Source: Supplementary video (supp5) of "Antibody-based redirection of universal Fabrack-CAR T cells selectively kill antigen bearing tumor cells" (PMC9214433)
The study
The authors build "Fabrack-CAR" human T cells, whose receptor carries a small peptide (meditope) instead of a tumour-binding domain. The peptide binds antibodies engineered with a matching site (memAbs), so the added antibody is meant to set which antigen the T cells recognise. They test this on cultured tumour cells and in mice.

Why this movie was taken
It is one of a set with different antibody conditions (no antibody, non-meditope trastuzumab, anti-HER2 memAb, anti-CD33 memAb, or both memAbs). The file has no condition label; from file order it is probably anti-CD33 memAb, but this is not certain. Equal numbers of two MDA-MB-468 breast cancer lines were plated together overnight: HER2-expressing cells (GFP, green) and CD33-expressing cells (DsRed, red). Fabrack T cells, with no fluorescent label described, and antibody were then added. Live widefield imaging, single view, one frame every 10 min for 24 h. No scale bar or clock.

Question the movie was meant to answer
What happens to the green and the red tumour cells over time when T cells and antibody are present?

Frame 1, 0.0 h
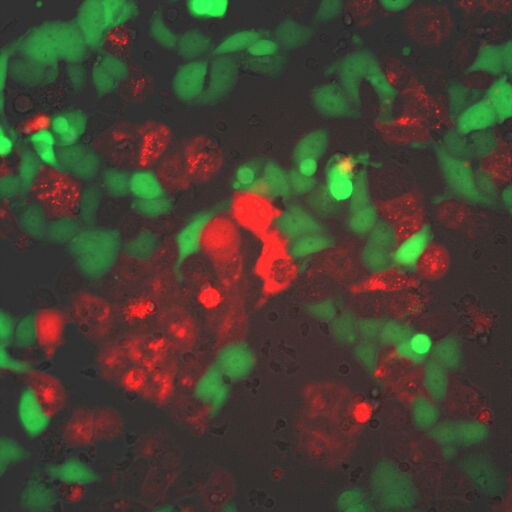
Two MDA-MB-468 breast cancer lines share this dish, and unlabelled Fabrack T cells have been added to hunt among them. The T cells' receptor displays only a meditope peptide, so it should recognise no tumour antigen by itself. A memAb must bridge the two cells, gripping HER2 or CD33 with its arms and the peptide with its engineered site. In CAR T cells generally, clustering of such receptors at a contact triggers release of perforin and granzymes, which kill the touching target. The experiment asks whether the antibody alone decides which neighbour dies; here it is probably anti-CD33, which would predict loss of the DsRed cells and sparing of the GFP cells.

For now both lines are largely intact, spread and attached in intermingled patches. GFP fills the HER2 cells evenly, whereas many CD33 cells hold DsRed in bright puncta, probably aggregated or lysosomal protein. Their expression varies widely: some flat cells are almost dark and show only in transmitted light, probably very dim CD33 cells, so a dim cell is not necessarily a sick one. The small dark cells, some irregular in outline, scattered in the gaps and over the tumour cells are probably T cells, not yet massed on either line. A few compact, bright tumour cells of both types are already rounded, either dividing or dying, and set a baseline for later losses.

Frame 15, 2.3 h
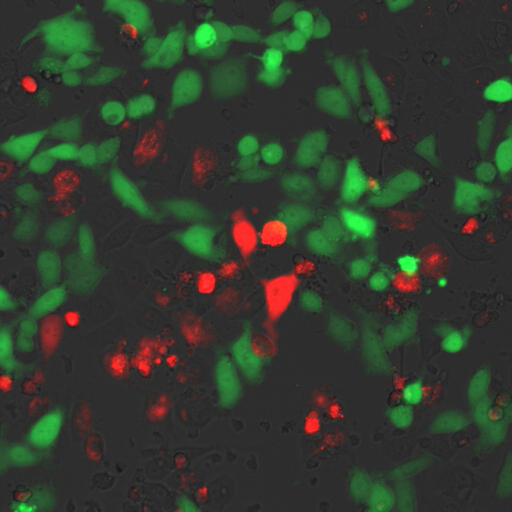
The CD33 cells are now dying selectively, but one by one rather than as whole patches. At the lower corner of the large central patch, several DsRed cells are reduced to granular clumps by about 1.2 h, and the patch nearer the bottom begins to break into compact bodies. One strongly expressing CD33 cell blebs around its whole edge at 2.0 h and is a shrunken ball by 2.3 h, while a dimmer neighbour turns granular, rounds up and contracts over about an hour. Blebbing and shrinkage look apoptotic, and the timing fits granzyme delivery by T cells. Small unlabelled cells, probably T cells, sit around some shrunken CD33 bodies, although no killing contact can be followed. Most of the central patch is still a flat sheet in transmitted light at 2.3 h; its DsRed fades from view mainly because background haze varies, so shape is the safer evidence.

Most HER2 cells stay spread and evenly filled with GFP, some changing shape or moving between CD33 cells. A few round up, and one next to CD33 cells blebs by 0.2 h and stays shrunken, perhaps bystander or spontaneous death. This selectivity supports the anti-CD33 assignment.

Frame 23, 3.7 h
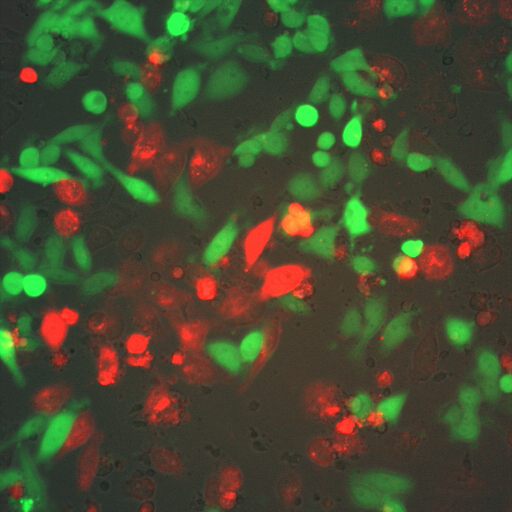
The HER2 cells are not only spared but cycling. Near the centre, one rounds into a smooth ball by about 2.8 h and splits into two small daughters by 3.5 h, while an earlier rounded pair flattens and spreads again. At the left edge, one bright sphere becomes two by 3.7 h. Much of their rounding is therefore mitosis, although one lobed, shrunken HER2 cell beside CD33 cells does not recover.

CD33 killing is continuing but incomplete. One strongly expressing cell starts as a scalloped ball and blebs for over an hour into a cluster of large lobes, as in apoptosis; its mixed signal is probably overlap with a HER2 cell. Two bright neighbours elongate and change shape without blebbing, perhaps because no T cell has engaged them effectively or they carry less CD33.

Much of the dim central CD33 sheet is still attached. In transmitted light its cells keep flat, nucleated outlines, but gaps are opening and some have narrowed to spindles, so the sheet is loosening while single cells die within it.

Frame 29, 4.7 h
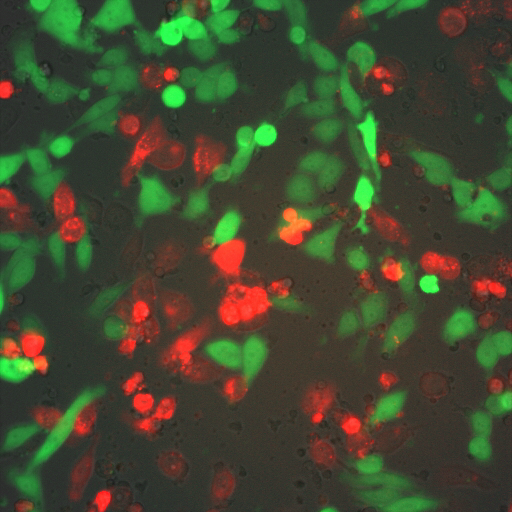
CD33 cells in the central patch keep failing one by one. A dim, spread CD33 cell turns granular between about 4.2 and 4.7 h, probably dying after a T cell's late contact, though no contact is resolved. The lower of the two bright central cells still has a broad outline at 4.2 h, rounds on top of it by 4.3 h, and by 4.7 h sits in a cluster of large lobes with a compact clump that has moved in. So many overlapping bodies hide whether the bright cell itself is dying or has only lost its grip. The other bright cell contracts but stays smooth-edged. Already shrunken CD33 cells shift and regroup, having probably lost attachment, while several dim ones remain spread.

The HER2 line stays healthy overall. The left-edge daughters flatten again soon after division, and a bright central cell rounds at about 4.0 h, then stretches out, so its rounding was reversible. The lobed HER2 cell remains shrunken, and another beside CD33 debris rounds up; its fate is unclear.

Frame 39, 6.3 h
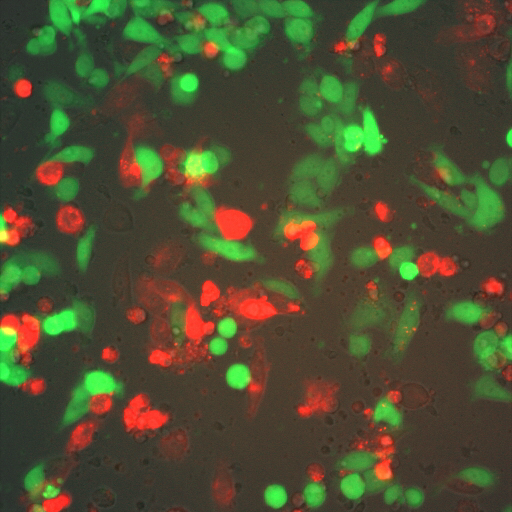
The HER2 line is now dividing in earnest while CD33 killing continues around it. At the left, one HER2 cell rounds by 5.2 h, splits by 5.8 h and its daughters are lengthening by 6.3 h. Near the centre, two attached neighbours round up: one yields two small daughters by 6.0 h, the other is still a smooth sphere. More spheres along the bottom are probably mitotic, so killing next door has not stopped the cycle. Sparing is not absolute: a bright spindle HER2 cell turns ragged at 5.2 h and is then lost from its site, and another at the lower left breaks into lobes, probably bystander or spontaneous death.

Among CD33 cells, the central cluster resolves into cells with different fates. Its compact clump separates and granular debris spreads between them, consistent with apoptosis of a dim cell, while the bright cell stretches into a spindle by 6.3 h, so its earlier rounding was reversible. Below it, another CD33 cell contracts by 5.2 h and is masked by granular debris at 5.7–6.0 h, but a smooth oval is there again at 6.2 h, so the debris probably came from a dimmer neighbour. The smooth bright cell above still survives.

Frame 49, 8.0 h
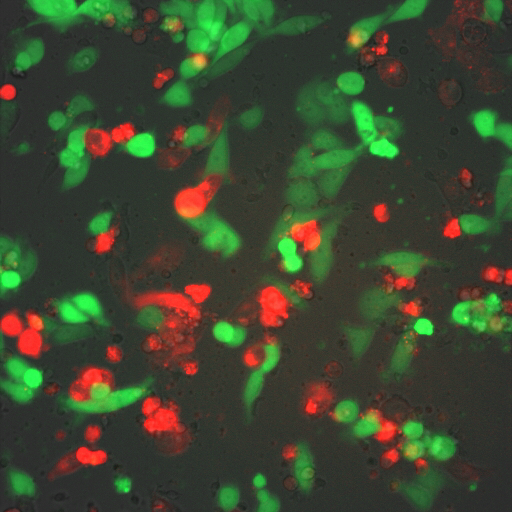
The T cells are probably still working through the CD33 line, and the next targets fail within an hour. A rounded CD33 cell at the left holds its outline until 7.0 h, when an unlabelled round cell of unclear identity lies against it, then is a small ragged clump by 7.2 h. Above it, a stretched CD33 cell pulls in and is lobed by 7.5 h, while the HER2 cell touching it stays whole. The bright spindle of the central cluster contracts by 6.7 h and remains a lobed ball, probably apoptotic, so its recovery was brief. The neighbouring CD33 cell that lay masked by debris does the opposite, stretching into a long spindle by 8.0 h, so it still grips the dish. The upper survivor rounds by 7.5 h but stays smooth, so mitosis or early death is possible.

The HER2 line keeps dividing: the central sphere splits by 6.7 h and its daughters spread into elongated cells, confirming mitosis. Some HER2 cells do worse: a compact sphere among CD33 debris never divides and turns angular, and a group at the right edge becomes lobed and granular, perhaps bystander death.

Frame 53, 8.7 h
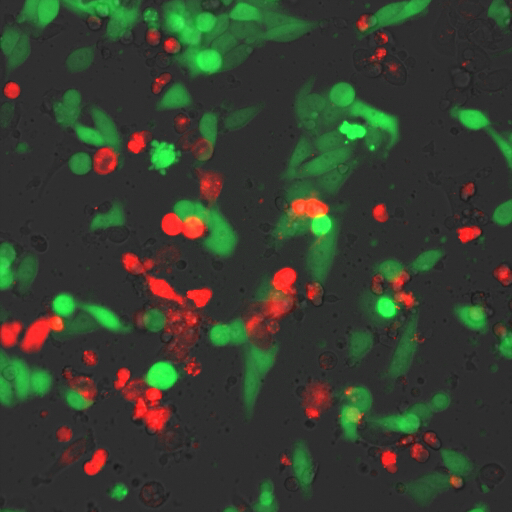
The upper surviving CD33 cell was dividing, which settles my earlier doubt between mitosis and early death: its smooth sphere becomes two equal, unblebbed spheres by 8.3 h, still side by side at 8.7 h. Some targets therefore stay healthy enough to cycle after more than eight hours, probably because no T cell has engaged them effectively. The central spindle, in contrast, shortens after 8.3 h, and the lobed CD33 ball beside it changes shape and shifts. Neither fate is clear. Fainter dim CD33 cells at 8.7 h partly reflect lower background haze.

One HER2 cell beside a dead CD33 clump does die: it rounds by 8.3 h, then blebs around its whole edge between 8.5 and 8.7 h, like apoptosis. Bystander killing, failed mitosis or spontaneous death could each explain it. Elsewhere, a HER2 spindle draws in steadily to a smooth sphere by 8.7 h, probably entering mitosis. At the right edge, one HER2 cell emerges smooth-edged, so I overcalled death for that whole group.

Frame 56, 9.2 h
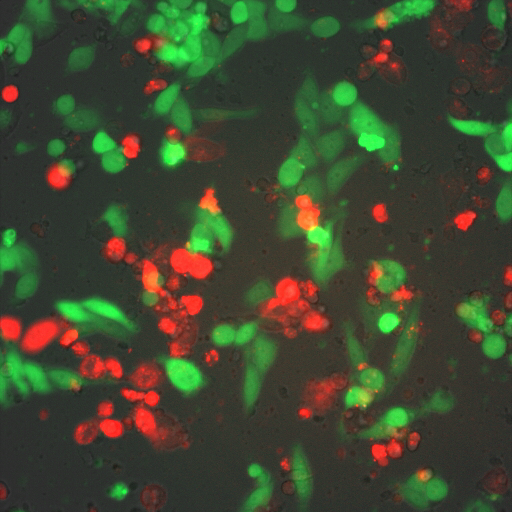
The CD33 daughters are still alive and unblebbed, pressing broadly together as they shift along the neighbouring HER2 cell, so T cell killing of this line remains patchy. A dim CD33 cell beside the lobed central ball stretches out by 9.0 h and pulls back by 9.2 h, while the spindle shortens further; neither shows a clear commitment to death. Dim CD33 cells at the upper right reappear with the haze, confirming that some apparent loss was contrast.

HER2 outcomes are mixed. The blebbing cell shrinks into a compact clump, strengthening the case for apoptosis. A dim sphere beside CD33 debris becomes two smaller spheres by 9.0 h, probably by mitosis. The large bright sphere nearby ruffles at 8.8 h, then spreads as one cell, showing that rounding need not mean division or death. In contrast, a HER2 cell touching CD33 debris at the top edge becomes scalloped by 9.2 h, and the patch near it looks lobed, possibly early bystander injury.

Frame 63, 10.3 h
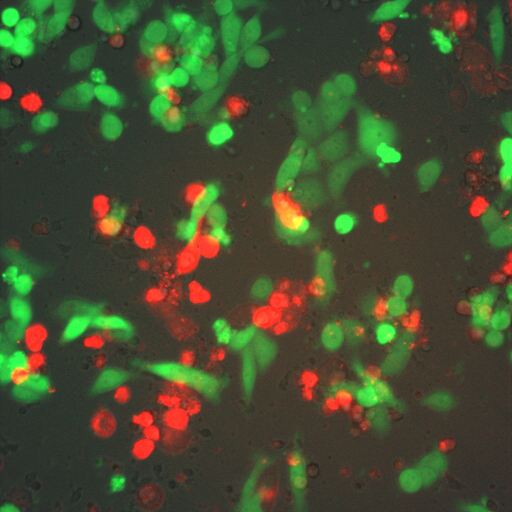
The surviving CD33 daughters still look viable: they stay unblebbed as they shift around each other, and by 10.3 h one stretches a process along the neighbouring HER2 cell, probably re-attaching after mitosis. Killing of this line still appears to advance cell by cell. The central CD33 spindle has given up its spread shape and seems to be a lobed clump by 9.3 h. The smooth oval CD33 cell at the left edge keeps its outline to about 9.7 h, then contracts to an irregular clump, perhaps after a late T cell contact. The bright CD33 body beside the central HER2 sheet elongates, but it is the cell that blebbed into lobes hours ago and its contents are still lobed in transmitted light, so this is probably shifting remains rather than recovery.

HER2 losses are becoming more noticeable. The two touching HER2 cells beside the central CD33 cluster are the daughters born at about 6.0 h; one is smooth at 10.0 h and heavily blebbed by 10.2 h, while its sister stays intact. Identical parentage with opposite fates points to a local, apoptosis-like trigger. The scalloped HER2 cell at the top edge seems to end as a ragged clump, supporting injury; bystander, antibody-independent or spontaneous death all remain possible. Yet the line still grows: a sphere atop the central sheet becomes two by 9.5 h, probably by mitosis, and the formerly ruffled cell spreads into a long spindle.

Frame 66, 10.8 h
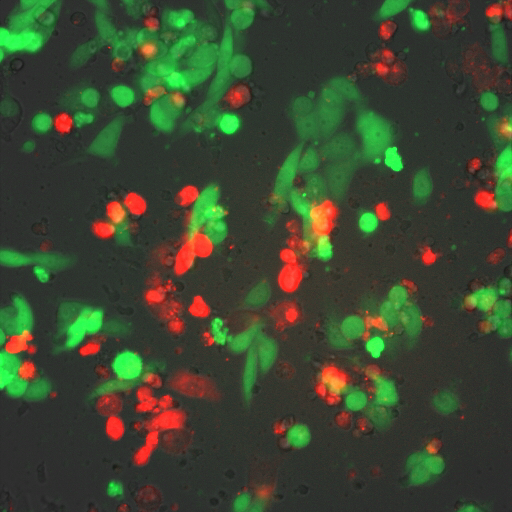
HER2 cells are now losing their hold abruptly. The spindle beside the central CD33 cluster collapses to a lobed clump by 10.5 h, just as small CD33 bodies reach it, and stays contracted. The large lower-left spindle pulls into a scalloped sphere between 10.5 and 10.7 h, and a bottom-edge spindle rounds and shifts upward, with CD33 debris beside it, by 10.8 h. Such fast retraction means adhesion and cortical tension changed suddenly; only the lobed cell looks apoptotic, while the spheres may be entering mitosis or recoiling. The cell that blebbed at 10.2 h breaks into a granular clump, confirming its death, while its sister stays spread. At the upper left, several rounded HER2 cells flatten out again.

The large spindle's retraction uncovers a dim, still-spread CD33 cell, another survivor. The CD33 daughters remain smooth, although the stretched process shortens. The lobed body beside the HER2 sheet shortens again, an old remnant rather than a new death. The central cluster pulls apart, freeing a bright oval body. DsRed gives it a smooth outline, but transmitted light shows a refractile, lobed interior, so it is probably the cell that contracted earlier and not a survivor.

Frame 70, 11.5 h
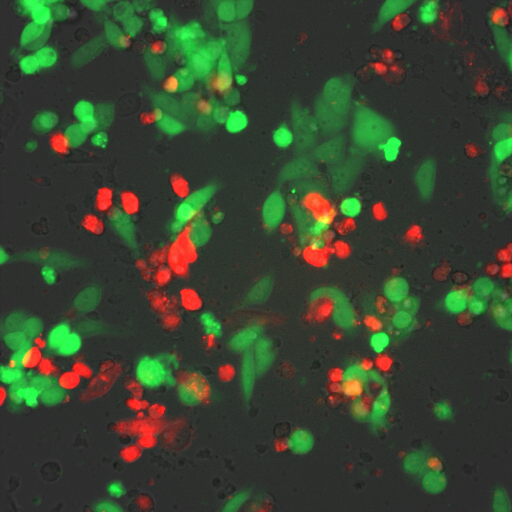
The CD33 line is still being lost cell by cell, although its remnants can mimic fresh deaths. The bright oval body freed from the central cluster loses its outline at 11.3 h only because other CD33 bodies press against it; it is still one compact, refractile body and does not spread, so its death, if complete, was earlier. The dim CD33 cell lying beside the large lower-left HER2 cell stays spread to 11.3 h, then pulls into a granular ball over a rounded HER2 neighbour by 11.5 h, its fate open. Another dim CD33 cell nearby appears to spread from round to spindle, and the CD33 daughters stay unblebbed, so viable targets remain.

Several HER2 cells have loosened their attachment. The large lower-left sphere stays round and undivided to 11.2 h, then becomes ruffled with one-sided protrusions, either blebbing or starting to spread again. Two bright cells beside it draw in to smooth, touching spheres. A dim HER2 cell at the lower right shrinks into an irregular clump, probably dying, while the central sheet stays spread.

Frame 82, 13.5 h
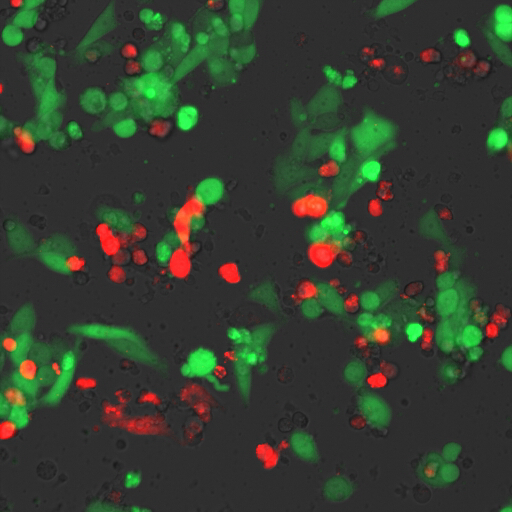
The CD33 line keeps losing its attached cells, while most HER2 cells that had rounded grip the dish again. The dim CD33 spindle at the lower left collapses into a granular clump by 11.8 h, so its spread shape did not mark lasting escape. The granular CD33 ball shrinks to a small remnant while the HER2 cell beneath it re-spreads, which is consistent with selective killing. Survivors persist: a dim CD33 patch below stays spread, an almost dark flat cell wedged between the central HER2 spindles, probably very dim CD33, holds to about 13.2 h, and the bright daughters appear smooth-edged, one stretched along its HER2 neighbour.

The two touching HER2 spheres open into long spindles, so their rounding was mitosis or temporary detachment, not death. The large HER2 cell's protrusions were re-spreading, since it is flat at 11.8–12.5 h, but it then retracts, rounds by 13.0 h and is scalloped with a trailing process at 13.5 h. Having recovered once, it may be injured or only unstable in adhesion. One of the central HER2 spindles contracts into bright lobes from about 12.8 h, probably dying, although older debris drifting onto it adds to the lobes.

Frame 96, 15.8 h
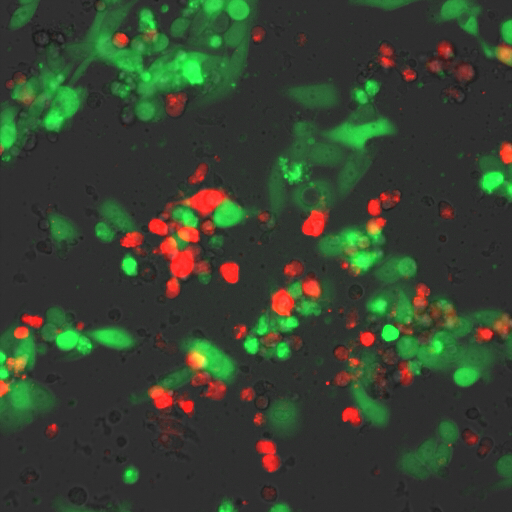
The CD33 line has now lost one of its last broadly spread patches. The dim CD33 cells at the lower left are still flat at 13.8 h, contract from 14.3 h and break into compact clumps by 15.8 h, so their long survival was a delay. Dead CD33 cells also gather around the two bright daughters, perhaps pulled together by the small unlabelled round cells, probably T cells, that sit among them. The daughters remain bright and compact without clear fragmentation, one still lying against its HER2 neighbour.

The HER2 line largely recovers its grip. The large cell I suspected was injured rounds into a full sphere by 14.3 h, then flattens again by 15.5–15.8 h, favouring unstable adhesion over death. One of the paired spindles also rounds and re-spreads. Some HER2 cells do die: one at the left blebs beside CD33 debris at 13.8 h and probably ends as a small angular remnant, while a rounded cell on the central sheet becomes granular fragments by about 15 h. Bystander or spontaneous death could both explain it.

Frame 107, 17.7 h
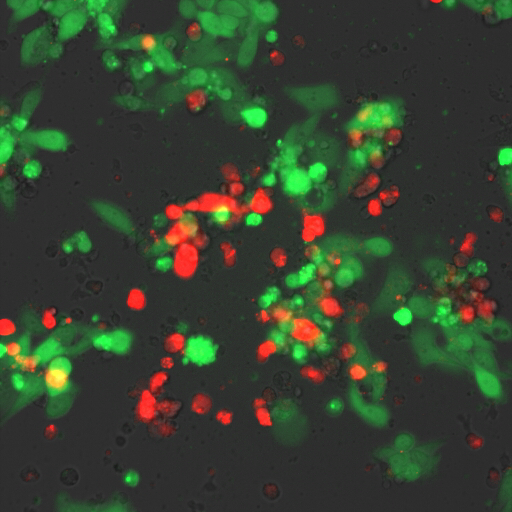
HER2 cells are now failing beside the CD33 debris, while much of their line stays attached. The large lower-left HER2 cell stays flat until at least 17.3 h, then contracts into a ball blebbing around its whole edge by 17.7 h. I favoured unstable adhesion too readily; this looks like apoptosis, although its earlier recoveries keep the outcome open. The HER2 neighbour of the CD33 daughters stretches into a spindle until 17.0 h, then loses that shape; a ragged bright sphere at the central sheet is probably the contracted cell.

Dead CD33 cells at the upper right draw together by about 16.8 h and, within half an hour, travel as a clump onto a bright HER2 cell, which turns lumpy. Small unlabelled round cells line the edges of the clump and move with it. These are probably T cells dragging the debris and bringing killers against HER2 neighbours, so bystander injury is possible, but overlap also alters that cell's look.

The CD33 daughters persist, the upper stretched and the lower a smooth oval, whereas almost no other CD33 cell remains clearly spread.

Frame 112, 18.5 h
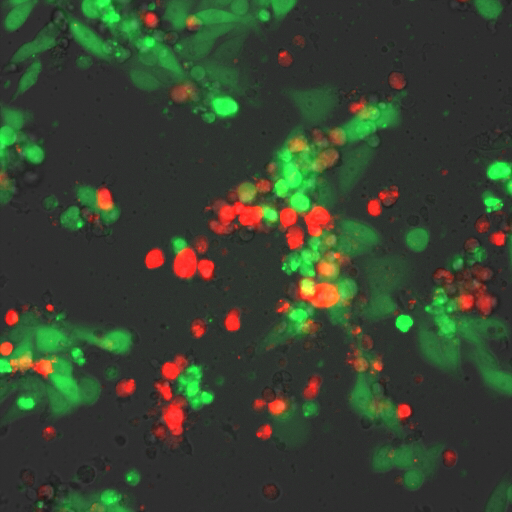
The last conspicuous CD33 survivors are now parting ways. The upper daughter stays a spindle to 18.0 h, shortens by 18.2 h and is lost among a row of CD33 lumps by 18.5 h. This abrupt collapse suggests late killing, although overlapping clumps hide its end. The lower daughter stays a smooth oval even as CD33 clumps touch it and move away.

The large lower-left HER2 cell goes from blebbing to a cluster of separate lobes by 18.5 h without re-spreading, so apoptosis now looks secure. The bright HER2 sphere on the central sheet also gives way to several lumps after 18.2 h, probably breaking up.

CD33 clumps continue to travel, probably dragged by T cells: one reaches a left-hand HER2 spindle as that cell gives way to two rounded bodies, whether by division or injury. Contact is not always lethal: the upper-right HER2 cell stretches out again, so its lumpiness was mainly overlap or reversible contraction.

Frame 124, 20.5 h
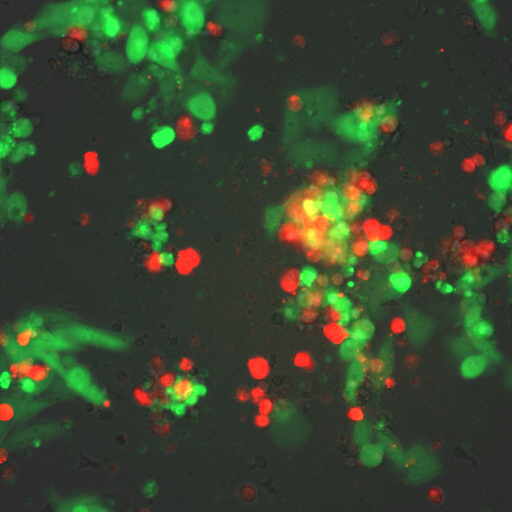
Dead tumour cells of both lines are now being gathered into compact mixed heaps, so the field is reorganising as well as dying. The row of CD33 lumps is swept into the central HER2 lumps by 18.8 h and the heap holds together to 20.5 h. At the lower left, CD33 clumps and the lobed HER2 remnants also merge. T cells clustering through one another and pulling on sticky debris probably drive this; doubled signal in the heaps is mostly overlap.

The lower CD33 daughter finally fails: it is a smooth oval to 19.8 h, then contracts and is lobed by 20.5 h, consistent with late apoptosis.

HER2 losses mount. The left-hand rounded bodies break into small lobes that drift toward CD33 debris, favouring injury over division. The upper-right HER2 cell shortens and turns lumpy again, so its recovery was temporary, and the right-hand patch retracts. Yet lower-left HER2 cells remain long and attached, so HER2 survival still far exceeds that of CD33 cells.

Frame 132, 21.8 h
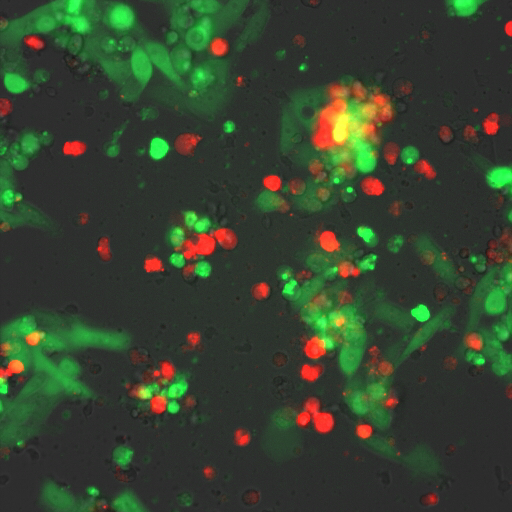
T cells are probably remodelling the dead material faster than they are killing now, since no broadly spread CD33 cell remains clearly visible. The central mixed heap stretches at 21.0 h, moves onto the upper-right HER2 patch by 21.3 h, and is compact again at 21.8 h. Debris alone would not contract and travel this way, so motile T cells clustered within it are the likely motor. The left-hand heap instead loosens into separate lobes, so these bonds are reversible.

The departing heap exposes dim, spread HER2 cells below its old site, so lying beside dead CD33 cells is not necessarily lethal. At the right, a rounded HER2 cell elongates again by 21.8 h and a dim neighbour stretches into a long spindle; the retraction I noted there was partly reversible. The lower-left and upper-left HER2 sheets stay attached. Losses continue: one bright, smooth HER2 sphere turns angular by 20.7 h and stays compact, probably dying, amid granular HER2 fragments.

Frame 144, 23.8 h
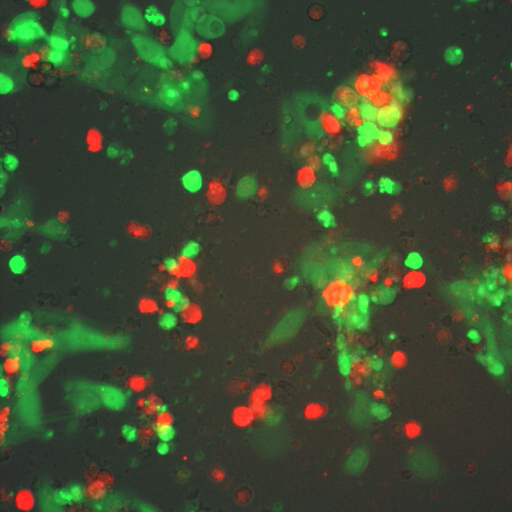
By the end of this record the CD33 line survives only as compact bodies with no clearly spread cell, while HER2 islands remain attached, mainly at the upper and lower left. That fits antibody-directed killing through CD33, although only the other antibody conditions can show how much of the HER2 loss is bystander, antibody-independent or spontaneous.

HER2 injury is still mounting near debris. A bright CD33 ball rides onto the central HER2 sheet by 22.2 h and stays; the long HER2 cell below holds to about 23.5 h, then gives way to a lobed strand by 23.8 h. The right-edge patch also turns lobed. I was too hopeful about the stretching spindles at the right: both lose their spread shape by about 22.5 h.

Other HER2 cells stay motile. One peels off the central sheet by 23.2 h as an intact spindle, and another separates from the lower-left sheet. The vacuolated HER2 cell beside the shifting upper heap stays flat, so contact with debris alone is not lethal.

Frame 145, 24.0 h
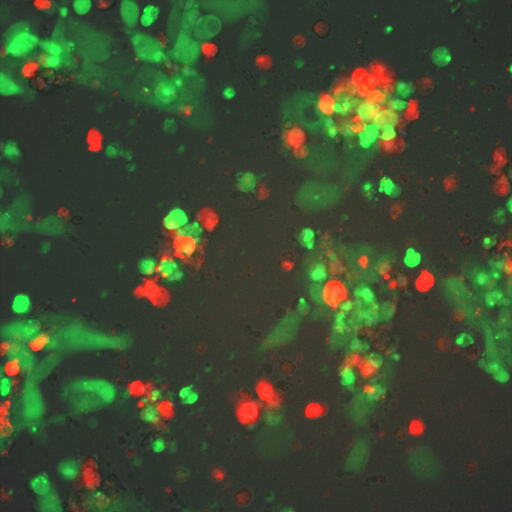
T cells are probably still hauling loose tumour bodies about while HER2 injury creeps on. The left-hand mixed heap tightens as an angular HER2 body and a CD33 ball move onto its top, and two CD33 balls below it close up into one clump. These bodies shift by a cell diameter or more in one interval and in differing directions, while spread HER2 cells hardly move. Flow or drift would carry neighbours alike, so crawling T cells are the likelier motor, though unresolved.

A dim HER2 cell that was a smooth oval beside a CD33 remnant is now spiky and scalloped, probably blebbing or pulling in on retraction fibres, so early death is possible but not settled. The bottom-left HER2 patch has lost much of its spread area and left rounded bodies. The main upper-left and lower-left islands, the central spindle and the vacuolated cell remain attached. The CD33 line still shows no clearly spread cell, so its loss remains far more complete.

